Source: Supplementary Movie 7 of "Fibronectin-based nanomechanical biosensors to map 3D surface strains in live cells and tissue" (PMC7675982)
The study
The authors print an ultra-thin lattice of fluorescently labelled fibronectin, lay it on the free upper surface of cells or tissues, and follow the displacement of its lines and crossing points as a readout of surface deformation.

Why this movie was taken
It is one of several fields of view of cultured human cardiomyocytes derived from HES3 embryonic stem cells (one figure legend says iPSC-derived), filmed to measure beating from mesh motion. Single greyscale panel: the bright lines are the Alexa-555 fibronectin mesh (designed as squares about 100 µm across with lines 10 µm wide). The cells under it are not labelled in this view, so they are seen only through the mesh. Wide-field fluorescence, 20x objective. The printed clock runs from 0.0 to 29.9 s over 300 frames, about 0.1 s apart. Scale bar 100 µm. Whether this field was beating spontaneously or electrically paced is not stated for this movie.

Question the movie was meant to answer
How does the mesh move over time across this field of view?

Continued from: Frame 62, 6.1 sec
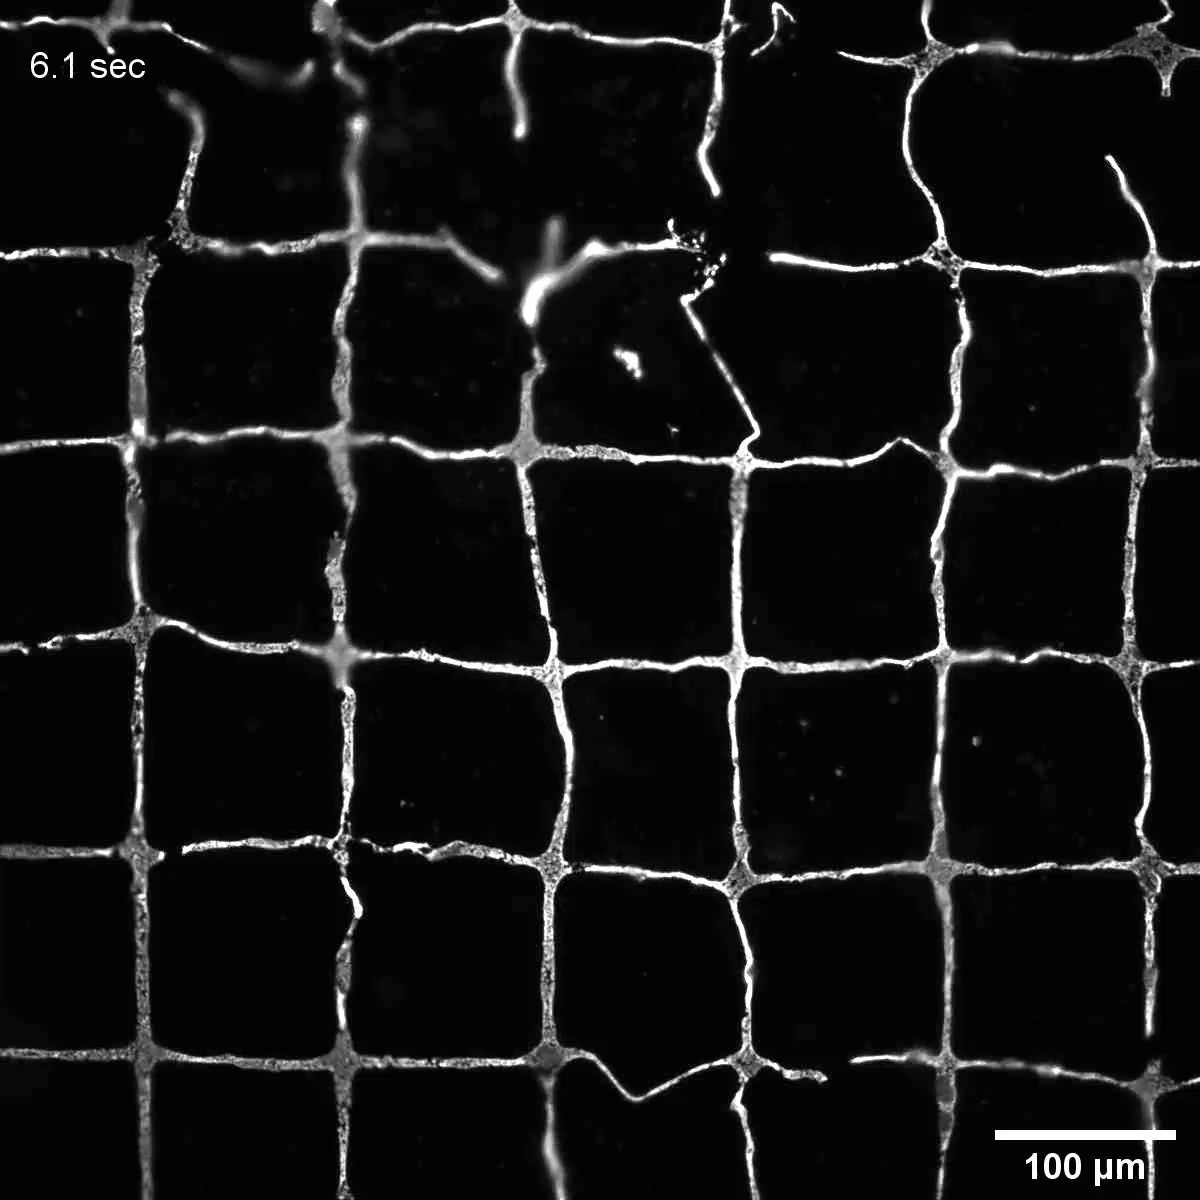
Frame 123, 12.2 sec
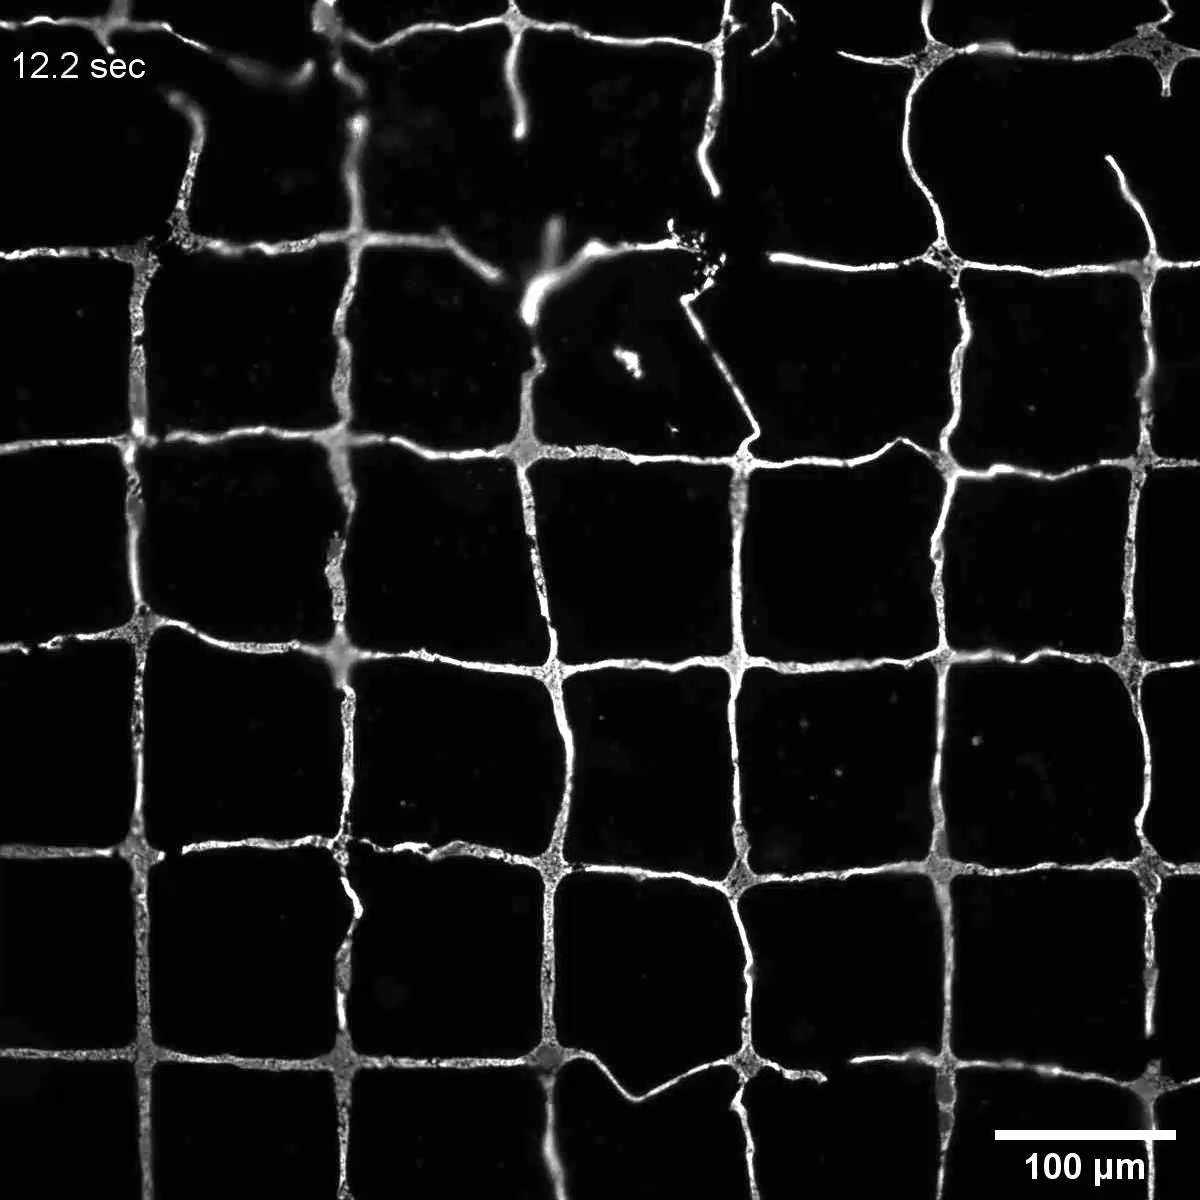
The cardiomyocytes hold the same two-to-one rhythm without visible lasting deformation. The tear group contracts near 6.5, 8.0, 9.6 and 11.1 s, at intervals of 1.51–1.55 s (39 per minute), while the central cells contract eight times, about every 0.77 s.

The latest main contraction shows how the two combine. Between 10.8 and 11.0 s the lower-central crossing rises nearly 4 µm as the central cells release. In the next 0.1 s the tear group starts and pulls it about as far again, remaking the kink. The crossing left of the tear moves inward by nearly 6 µm and the right-hand strand leans about 5 µm left. The central cells then contract too, drawing the crossing back while the tear group is still near its peak, and again at about 12.0 s when the tear group is quiet.

At 12.2 s the centre is therefore contracted, as at 6.1 s, and almost every crossing matches that frame within about 1 µm. Constant amplitude argues against fatigue or progressive detachment of the mesh. Calcium clearance is probably sufficient even at the faster central rate, since the square's lower side reopens to about 110 µm between contractions.

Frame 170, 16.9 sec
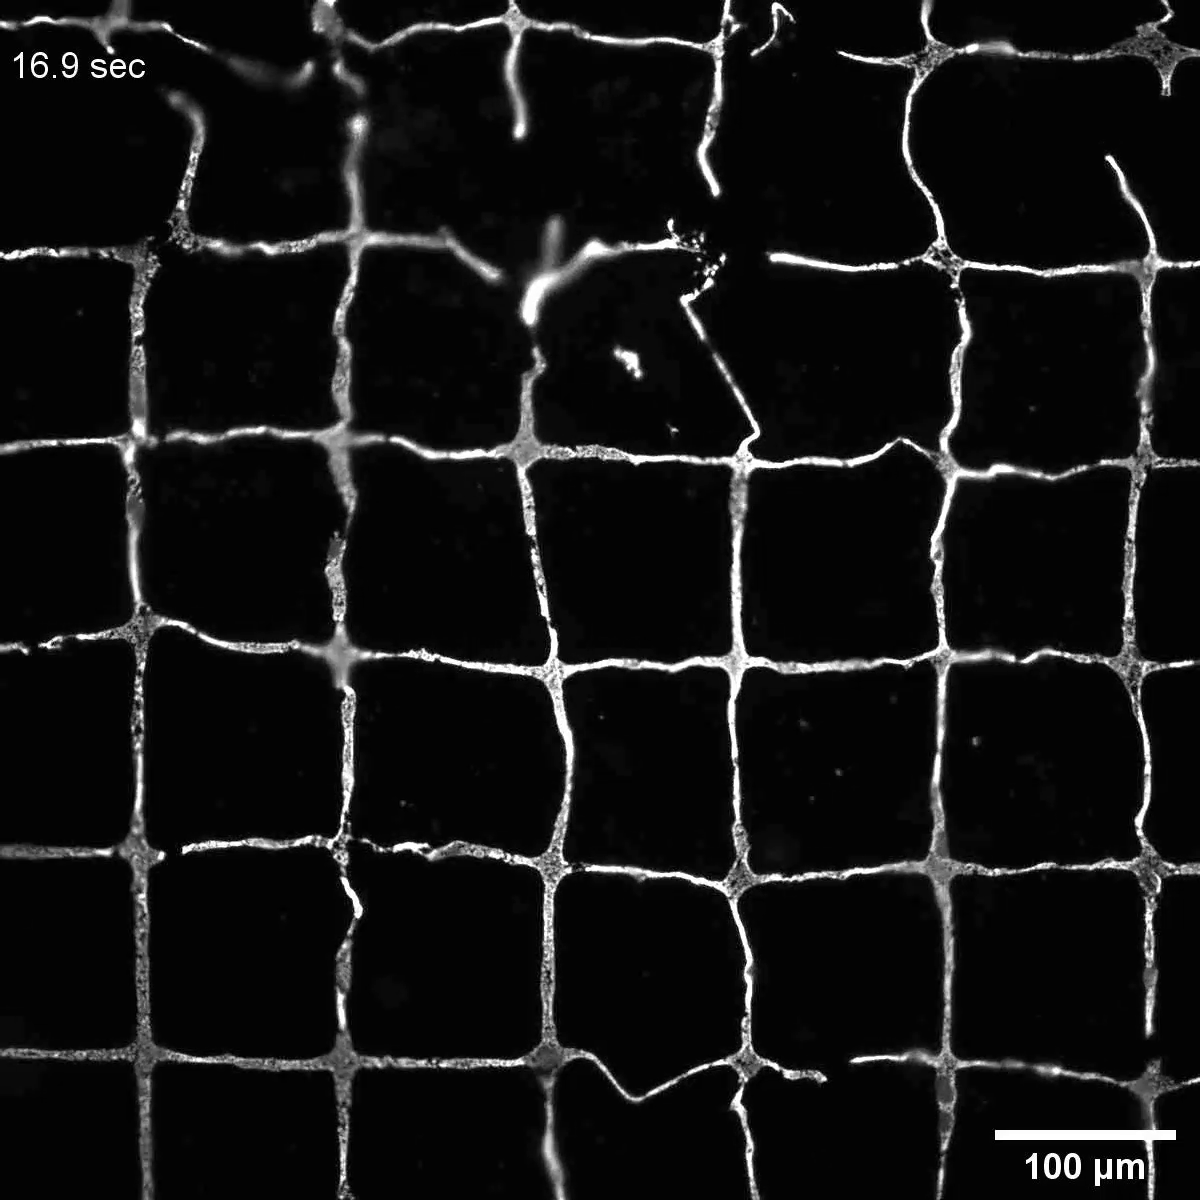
The cardiomyocytes continue unchanged, with the tear group contracting near 12.6, 14.2 and 15.8 s and the central cells about every 0.77 s, two contractions to one. The main interval lengthens slightly, from about 1.55 to 1.58 s, so the rhythm drifts a little although the two groups stay locked.

The latest main contraction starts between 15.7 and 15.8 s. The central strand kinks below its crossing and the surface on either side of the tear converges by 5–6 µm each. The tear group is nearly released by 16.4 s. The faint bend left in the central strand until about 16.5 s is not slower loss of tension: the central cells have just relaxed, letting the lower-central crossing rise toward its neighbour. At 16.6–16.7 s they contract again, pull the crossing down by more than 5 µm and straighten the strand. A straight strand therefore marks central contraction, and a kinked one the tear group's pull with the central cells released or overcome.

At 16.9 s the centre is contracted, which is why the frame matches 12.2 s within about 1 µm. The tear is no wider, so this further beating left no visible lasting strain.

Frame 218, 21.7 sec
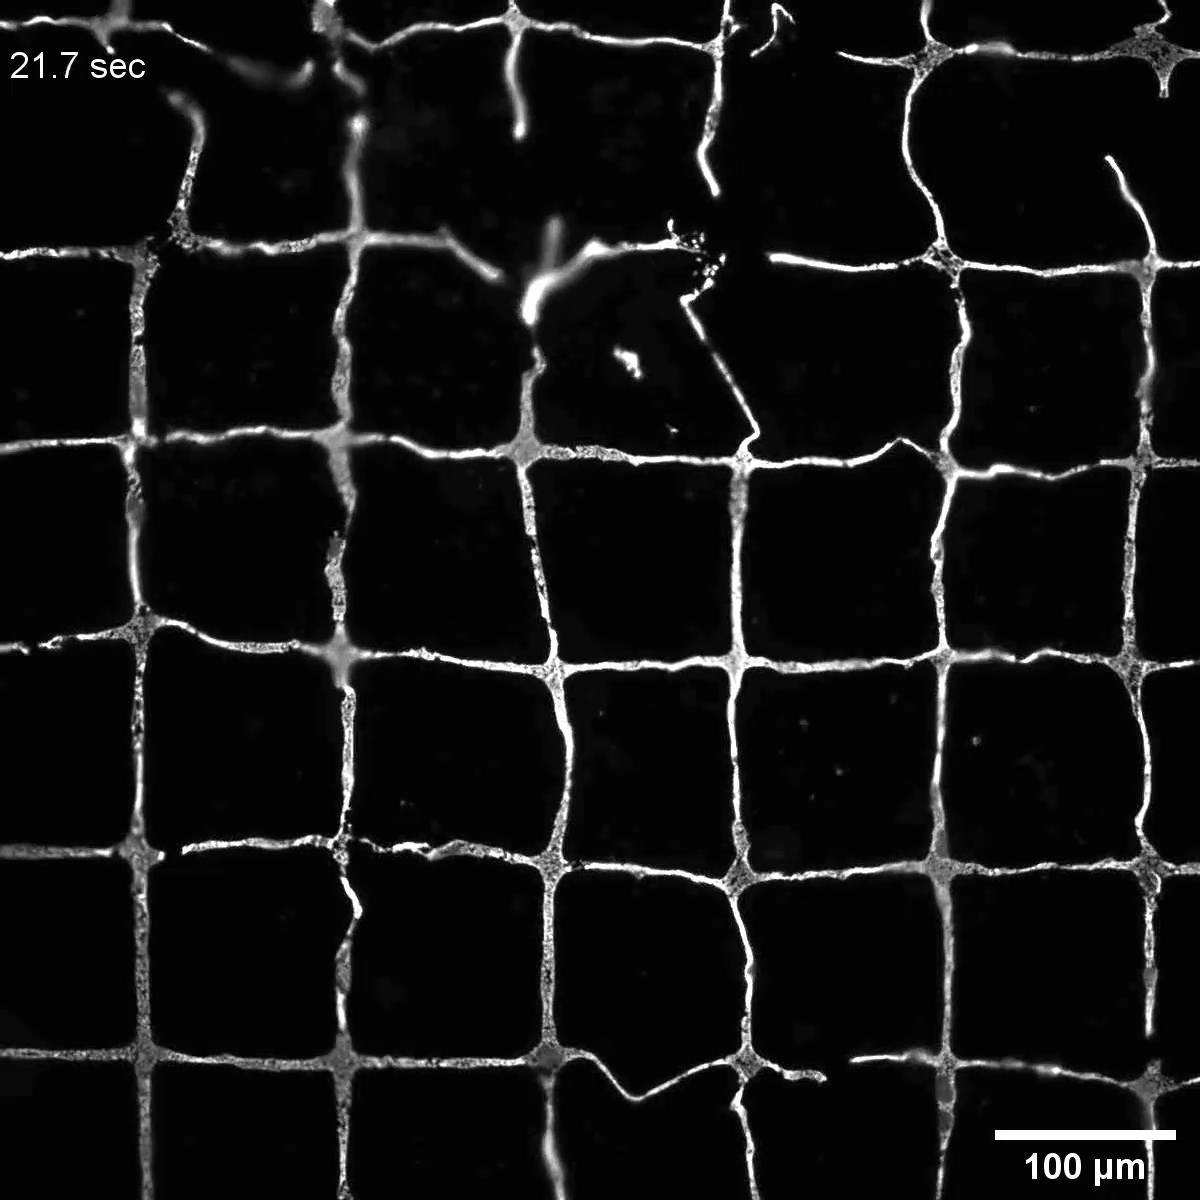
The central cardiomyocytes lose their fixed rhythm. Until about 20.5 s they contract every 0.74–0.80 s, twice for each contraction of the tear group, which comes near 17.4, 18.9 and 20.5 s. The next central contraction is then missing at its expected time of about 21.3 s and arrives near 21.6 s, 1.1 s after the last.

The gap shows the sheet with both groups quiet. From 21.3 to 21.5 s almost nothing moves, the lower side of the central square is 110.5 µm long and the lower-central crossing lies about 6.5 µm above and to the right of its 16.9 s position. This is probably the relaxed shape, so the 16.9 s shape was a contracted one. When the delayed contraction comes, it moves that crossing 5.6 µm in 0.2 s and shortens the lower side to 104 µm (6%).

At 21.7 s the centre is therefore contracted, which is why the frame resembles 16.9 s within about 1–2 µm. Force per contraction looks preserved, so the change probably lies in excitation: a slower central pacemaker, or an impulse that failed or was delayed in reaching these cells. The tear has not visibly spread.

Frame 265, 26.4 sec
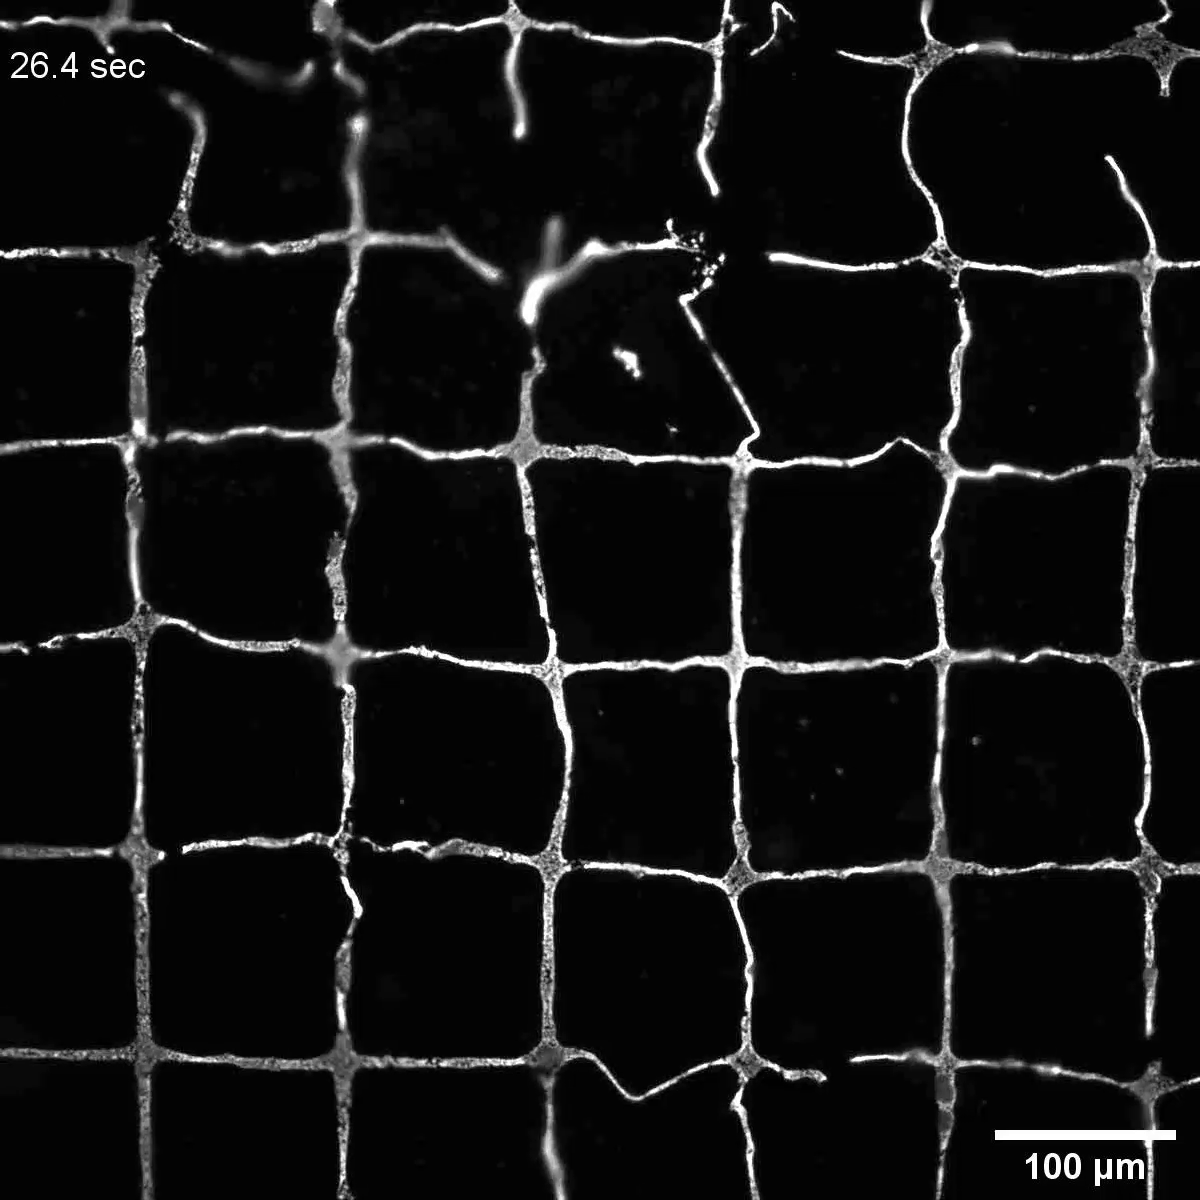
The cardiomyocytes now beat irregularly in both groups. The tear group contracts near 21.85, 23.5 and 25.1 s: the first only 1.35 s after the beat before it, the others after about 1.6 s. The central cells contract near 22.4, 23.5, 24.4, 25.2 and 26.3 s, at intervals of 0.8–1.2 s, with motionless pauses around 23.2 and 26.1 s.

The early beat exposes what central contraction normally does. It starts about 0.2 s after the delayed central one, so the central cells are relaxing as the tear group pulls. The lower-central crossing travels nearly 10 µm and the lower side of the central square is stretched to 113 µm, beyond its quiet length of 110 µm. In the next two beats the central cells contract as well, hold the crossing back and shorten that side to about 107 µm.

Human stem-cell-derived sheets can conduct at about 20 cm/s [PMC5570338], which would cross this field in a few milliseconds. Lags of 0.2 s therefore suggest poor coupling, a roundabout path or separate pacemakers, and intervals varying from 1.35 to 1.63 s make steady, fully captured pacing unlikely. At 26.4 s the centre is contracted and the tear group is just starting, so the sheet is not at rest. Torn edges are unchanged.

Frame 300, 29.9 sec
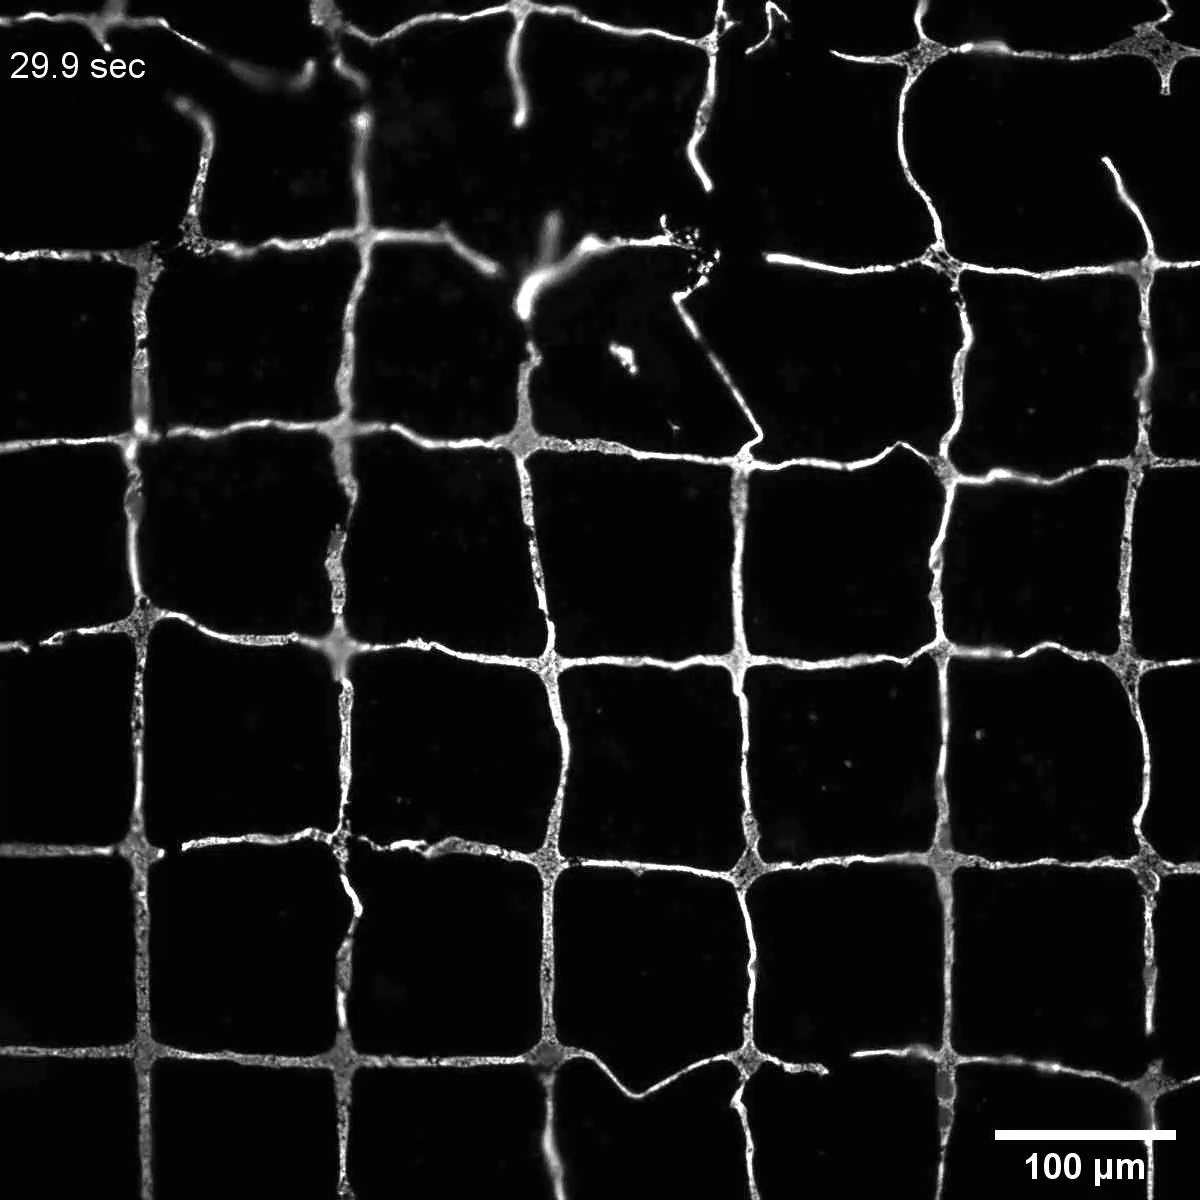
The cardiomyocytes end the movie just past the peak of another main contraction, still out of their earlier pattern. The tear group contracts near 26.5, 28.1 and 29.5 s, at intervals of 1.4–1.6 s; the central cells contract near 27.4, 28.3 and 29.4 s.

At 28.2 s the tear group again pulls while the central cells are releasing. The lower-central crossing then makes its largest excursion, about 12 µm in 0.5 s, the span above it shortens from 118 to 110 µm (7%) and the lower side of the central square stretches to 114 µm. The central cells contract immediately afterwards, and from 29.0 to 29.3 s the whole surface is quiet.

The final beat begins with the centre at 29.4 s, and the tear group follows about 0.1 s later. By 29.9 s the crossing left of the tear is about 5 µm inward of its quiet position, while the central cells are already letting go: the lower side has reopened from 105 to 110 µm. Three main beats, near 21.9, 26.5 and 29.5 s, have now closely followed a delayed central contraction, so excitation may sometimes pass from the centre to the tear. The beat at 28.1 s does not fit that order. Peak force around the tear still looks unchanged; the last release is not recorded.

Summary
Cardiomyocytes shorten when calcium lets myosin pull on actin. Fibronectin bound to their upper surface, probably through integrins, follows. Two contracting groups share this field. One, around the tear, contracts twenty times, on average every 1.54 s (39 per minute), drawing the surface on either side of the tear inward by 5–6 µm. The other, near the lower side of the central mesh square, pulls the square's crossings together and shortens that side from about 110 to 104 µm (6%).

Until about 20.5 s the central cells contract every 0.77 s, exactly twice per contraction of the tear group: once with it and once between. Then the pattern breaks. Central intervals lengthen to 0.8–1.2 s and main intervals vary from 1.35 to 1.63 s. Pauses now show both groups quiet, for example at 21.4, 23.2, 26.1 and 29.2 s. The recurring shape at 0.0, 1.6, 6.1, 12.2, 16.9, 21.7 and 26.4 s is not rest but wholly or partly contracted centre.

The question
Largely answered for motion in the plane. The mesh moves locally and repeatedly rather than drifting; the bottom row and far right move only about 1–3 µm and the tear does not grow. Two displacement patterns, one for each group, account for about 94% of the movement. The lower-central crossing is pulled by both: up and right by the tear group, down and left by the central cells. It therefore moves farthest, about 12 µm, at 28.2 s, when the tear group contracts while the central cells are releasing. The kymograph shows the same change from regular to irregular after about 20 s. Height changes, strain at loose ends, and calcium or voltage are not recorded, and where excitation starts is unresolved.

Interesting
1. Neighbouring cells beat at a two-to-one ratio. The companion field, Region 2, also has areas moving about 1.37 and 0.67 times per second. Cells at half rate may be refractory to every second impulse, or two pacemakers may lock. The ratio is clear, its cause is not. Image voltage with the mesh and pace slowly; one-to-one following at low rates would favour conduction failure.

2. Locking fails after about 20.5 s. Three early main beats follow a delayed central contraction by 0.1–0.2 s, suggesting that excitation can cross from centre to tear, but the 28.1 s beat does not fit. In human iPSC-derived clusters, regional calcium synchrony falls during culture on plates [PMC4710702], so weakening coupling is plausible. Irregular intervals make steady, fully captured pacing unlikely. Record for minutes and partially block gap junctions; independent pacemakers should drift in phase.

3. Choice of reference changes the strain map. Taking the first frame as zero makes central release look like a strong upward pull and hides central contraction. This is well supported, since the pauses agree within about 1 µm. Block myosin at the end of a recording to find the true unloaded shape, then remap strain.

